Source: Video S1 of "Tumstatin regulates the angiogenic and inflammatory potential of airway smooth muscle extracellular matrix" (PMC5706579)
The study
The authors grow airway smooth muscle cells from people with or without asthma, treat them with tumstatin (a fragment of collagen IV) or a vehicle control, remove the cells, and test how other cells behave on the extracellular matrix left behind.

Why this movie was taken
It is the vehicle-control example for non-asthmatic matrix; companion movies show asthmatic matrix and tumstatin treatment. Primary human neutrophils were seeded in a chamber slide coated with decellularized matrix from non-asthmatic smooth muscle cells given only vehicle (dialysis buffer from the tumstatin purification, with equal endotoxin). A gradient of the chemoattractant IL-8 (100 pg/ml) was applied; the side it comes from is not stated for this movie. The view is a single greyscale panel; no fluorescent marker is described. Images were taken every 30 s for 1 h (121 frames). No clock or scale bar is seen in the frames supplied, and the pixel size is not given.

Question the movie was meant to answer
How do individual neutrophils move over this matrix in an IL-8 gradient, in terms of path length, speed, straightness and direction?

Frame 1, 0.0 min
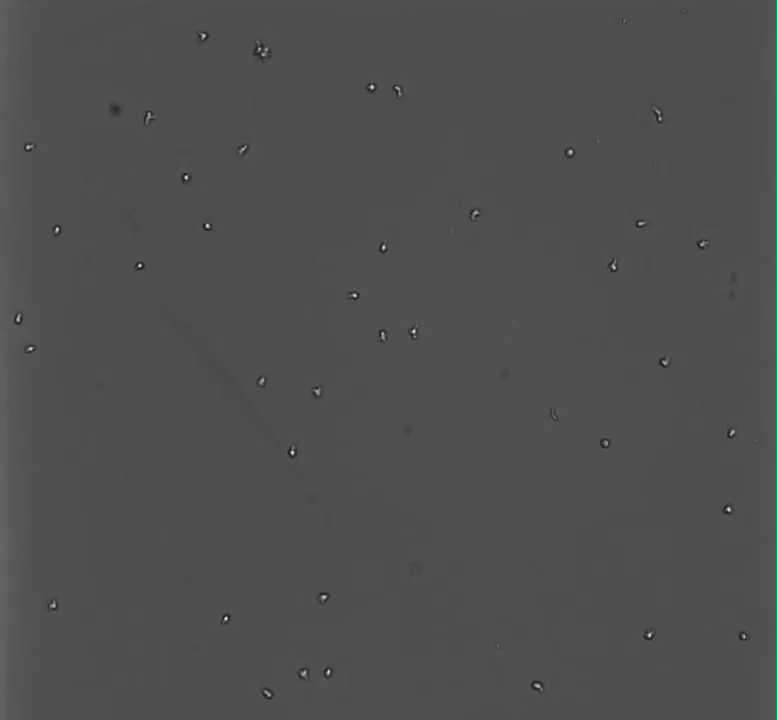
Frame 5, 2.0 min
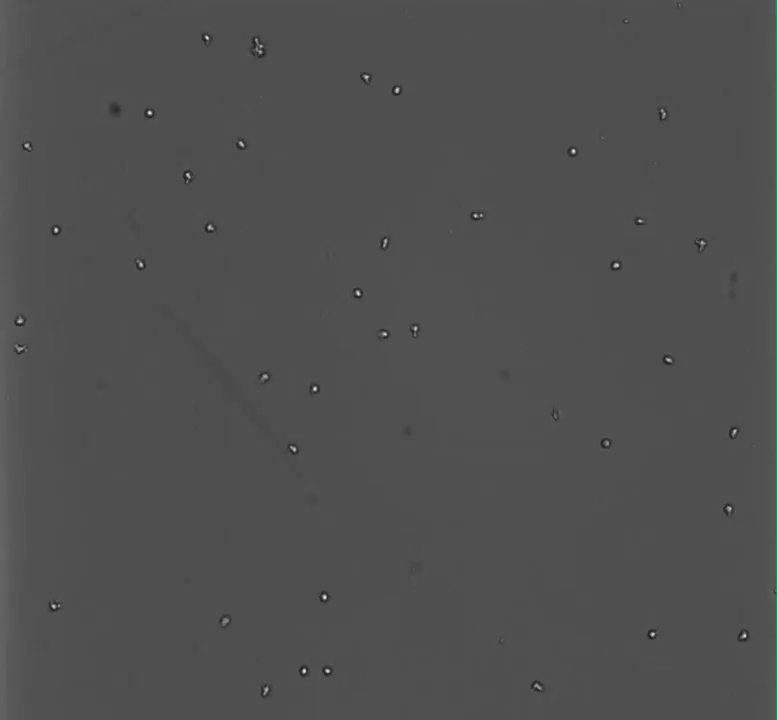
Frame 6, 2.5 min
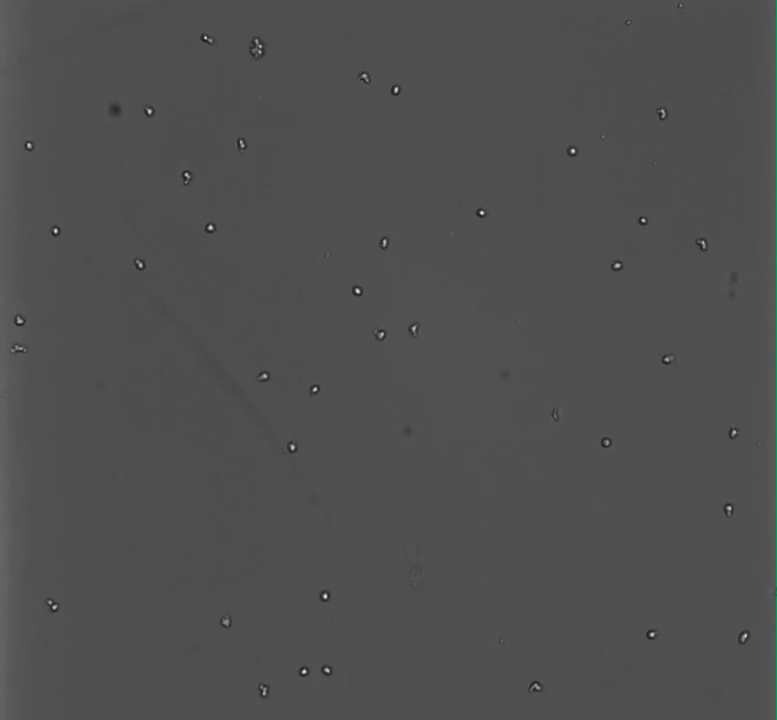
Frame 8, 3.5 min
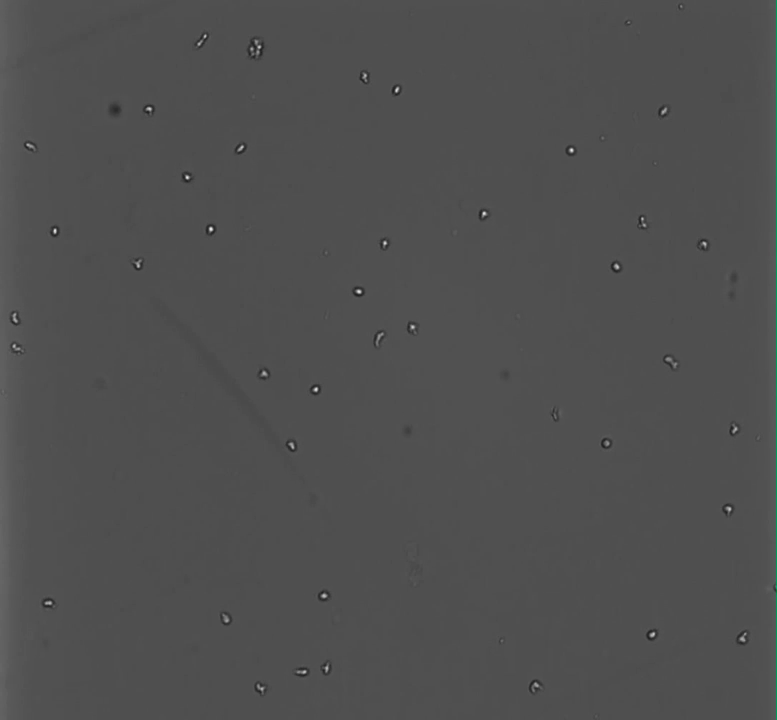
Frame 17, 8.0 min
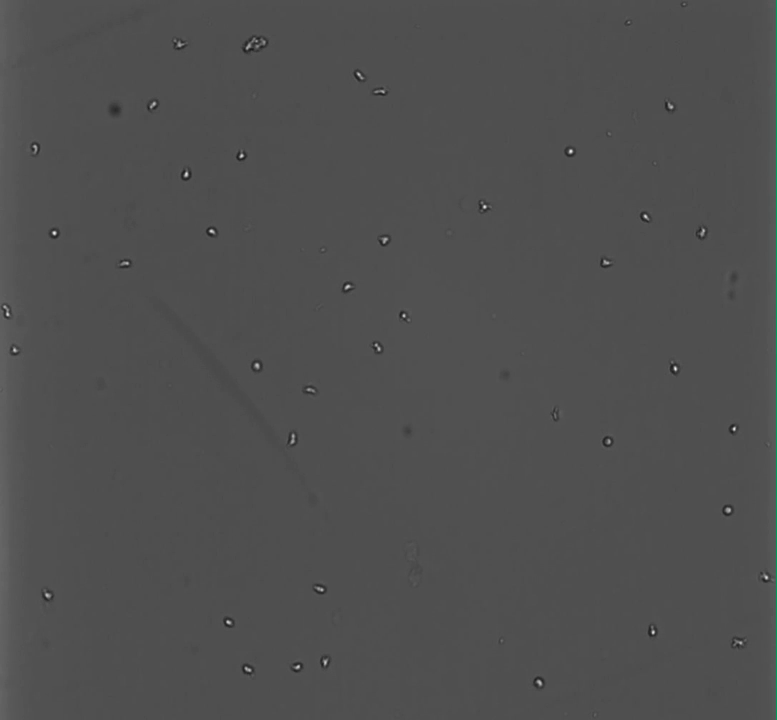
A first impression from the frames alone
Right-hand cells turn around: rightward or flat early, leftward after about 20-35 min, later than left-hand cells. The notes call the right-hand lean intermittent, but individual histories suggest an ordered turn. A mid-right cell goes right and down until about 17-20 min, then up and left. Its upper neighbour barely moves until about 20.5 min, then crawls steadily left. A lower-right cell goes right until about 30-34 min, then left; another near the right edge turns at about 20 min. Two cells leave by the right edge at about 20-24 min, and cells appear at similar heights from about 34 min heading left (same identity is a guess). Many left-hand cells already lean left by 8 min. One explanation is a guidance signal that reaches the right side later, as an IL-8 front spreading from the left would; no source side is stated. Against this, one cell near the top right keeps going right and one right-hand cell runs left first, then right. Random turning in a few cells is a serious alternative.

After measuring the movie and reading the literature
Neutrophils farther from IL-8 lean toward it less
In one movie, white blood cells far from the attractant reservoir (on the right) mostly did not drift toward it in the first 20 minutes (3 of 10 did, against 22 of 23 other cells), but a later, ordered turn-around of those far cells could not be shown and was not seen in three companion movies.

The first reader proposed that right-hand neutrophils start flat or rightward and turn left after 20-35 min, later than left-hand cells, as a signal spreading from the left would cause.

What went against it comes first. Of nine right-third cells followed through both periods, mean velocity went from +0.15 to -0.47 px/min (p=0.25); four have the described history, five do not. The right half as a whole (n=12) gives p=0.064. The other 20 cells changed by a similar amount, so nothing is special to the right (interaction p=0.97). Turning time is not clearly ordered by position (rho 0.31, p=0.12). The 30-34 min example is a contact between two cells, and two late leftward cells entered by the edge. None of the three companion movies repeats the turn.

What is there: in the first 20 min only 3 of 10 right-third cells moved net left, against 22 of 23 others (p=0.0002), stable to where the field is cut. Right-hand cells lacked the leftward lean; a truly rightward start is not shown. This holds for one movie. S2 agrees with only four right-hand cells, S3 leans the other way, and S4, the largest, shows no side difference.

The supplement places IL-8 on the left, so the first reader guessed the source correctly. Late arrival is physically plausible: the chamber's designers report a shallow gradient at 1 h and steady state after 8-12 h, and my rough estimate gives 12-18 min for the far side. Yet a fixed dependence of velocity on position predicts held-out cells better than a moving front (0.943 against 1.03-1.06). This comparison picked the front in 40 of 40 simulations of a full-strength sharp one. A weak or gradual front stays possible; simpler tests had power of only 23-43%. Fixed position dependence is itself modest in S1, absent in S3 and S4, and unmistakable only in S2. Its cause was not tested.

The paper pools x-fmi and moves all tracks to one origin, discarding start side and time; I found no mention of delay. The nearest work opened already invokes slow gradient development for neutrophils in such slides.

Verdict: a real early side difference in this movie, an unproven turn, and an explanation that is plausible but not favoured.

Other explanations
1. Gradient reaching the right side later, about 25%. FOR: left source; early side difference that shrinks later; my diffusion estimate (assumed 1 mm gap, D 130 um2/s) gives 12-18 min to half-steady slope on the far side; the chamber's gradient is still shallow at 1 h and steady at 8-12 h; front fit beats shuffled x, p=0.013, though any x-dependence can do this. AGAINST: no significant right-hand change (n=9), no interaction, no clear order of turning, poorer held-out fit, not in S2-S4. A full-strength sharp front (0 to -1.7 px/min, 10 to 35 min across) is disfavoured by the 40/40 control; a weak or graded one is not excluded. The simpler tests had power of only 0.23 and 0.43.
2. Random turning in a few cells as the whole story, about 20%. FOR: the turning itself is not significant, and one of four movies with several strips looked at gives some chance of a false lead. AGAINST: 3/10 vs 22/23, p=0.0002, stable across cuts.
3. Edge sampling and contact or identity errors as the whole story, about 5%. They affect tracks 55 and 57 and the 38/39 example, not the early count.
4. Stage drift: excluded, 0.2 px or less.

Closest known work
Nearest: PMC8589351 (passages opened): human neutrophils in ibidi slides toward fMLP, tracked in 30-min windows; low early directionality in fibrin is attributed partly to slow gradient development. Differs: gels, fMLP, no position-by-time analysis in the passages read.
PMC3118187 (passages opened): the u-Slide Chemotaxis chamber; diffusion-built gradient, shallow at 1 h, steady at 8-12 h. Differs: HT-1080 and HUVEC, no turning by position in the passages read.
PMC3897492 (passages opened): neutrophils in opposing IL-8/LTB4 gradients reverse repeatedly and first direction depends on starting half. Differs: two attractants, flow device.
PMC7066204 (search only): self-generated gradients; untested here.
Left as new: only the within-field early difference in S1 (3/10 vs 22/23) and the S2 divergence, both read out from these movies, cause unknown.

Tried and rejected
Change points of 15, 20, 25, 30 min: no significant right-hand change. Speed onset as a front marker: rises after 10 min in all thirds together. Right-to-left front and uniform step: small gains (0.987, 0.991). My own claim that the leftmost third starts slower than the middle: p=0.16, withdrawn. My claim that cells everywhere lean left more with time: p=0.08 in S1 left/middle cells, significant only in S4 (p=0.002), reversed in S3 (left two-thirds p=0.03), so withdrawn as general. S4 as replication: onset after about 10 min in the left and middle thirds; the right third rises more gradually by eye (-0.23, -0.49, -0.70, -1.27 px/min), but side tests are null. Tests that could not be run: tracer dye, no-IL-8 or reversed-gradient control, repeat S1 fields.

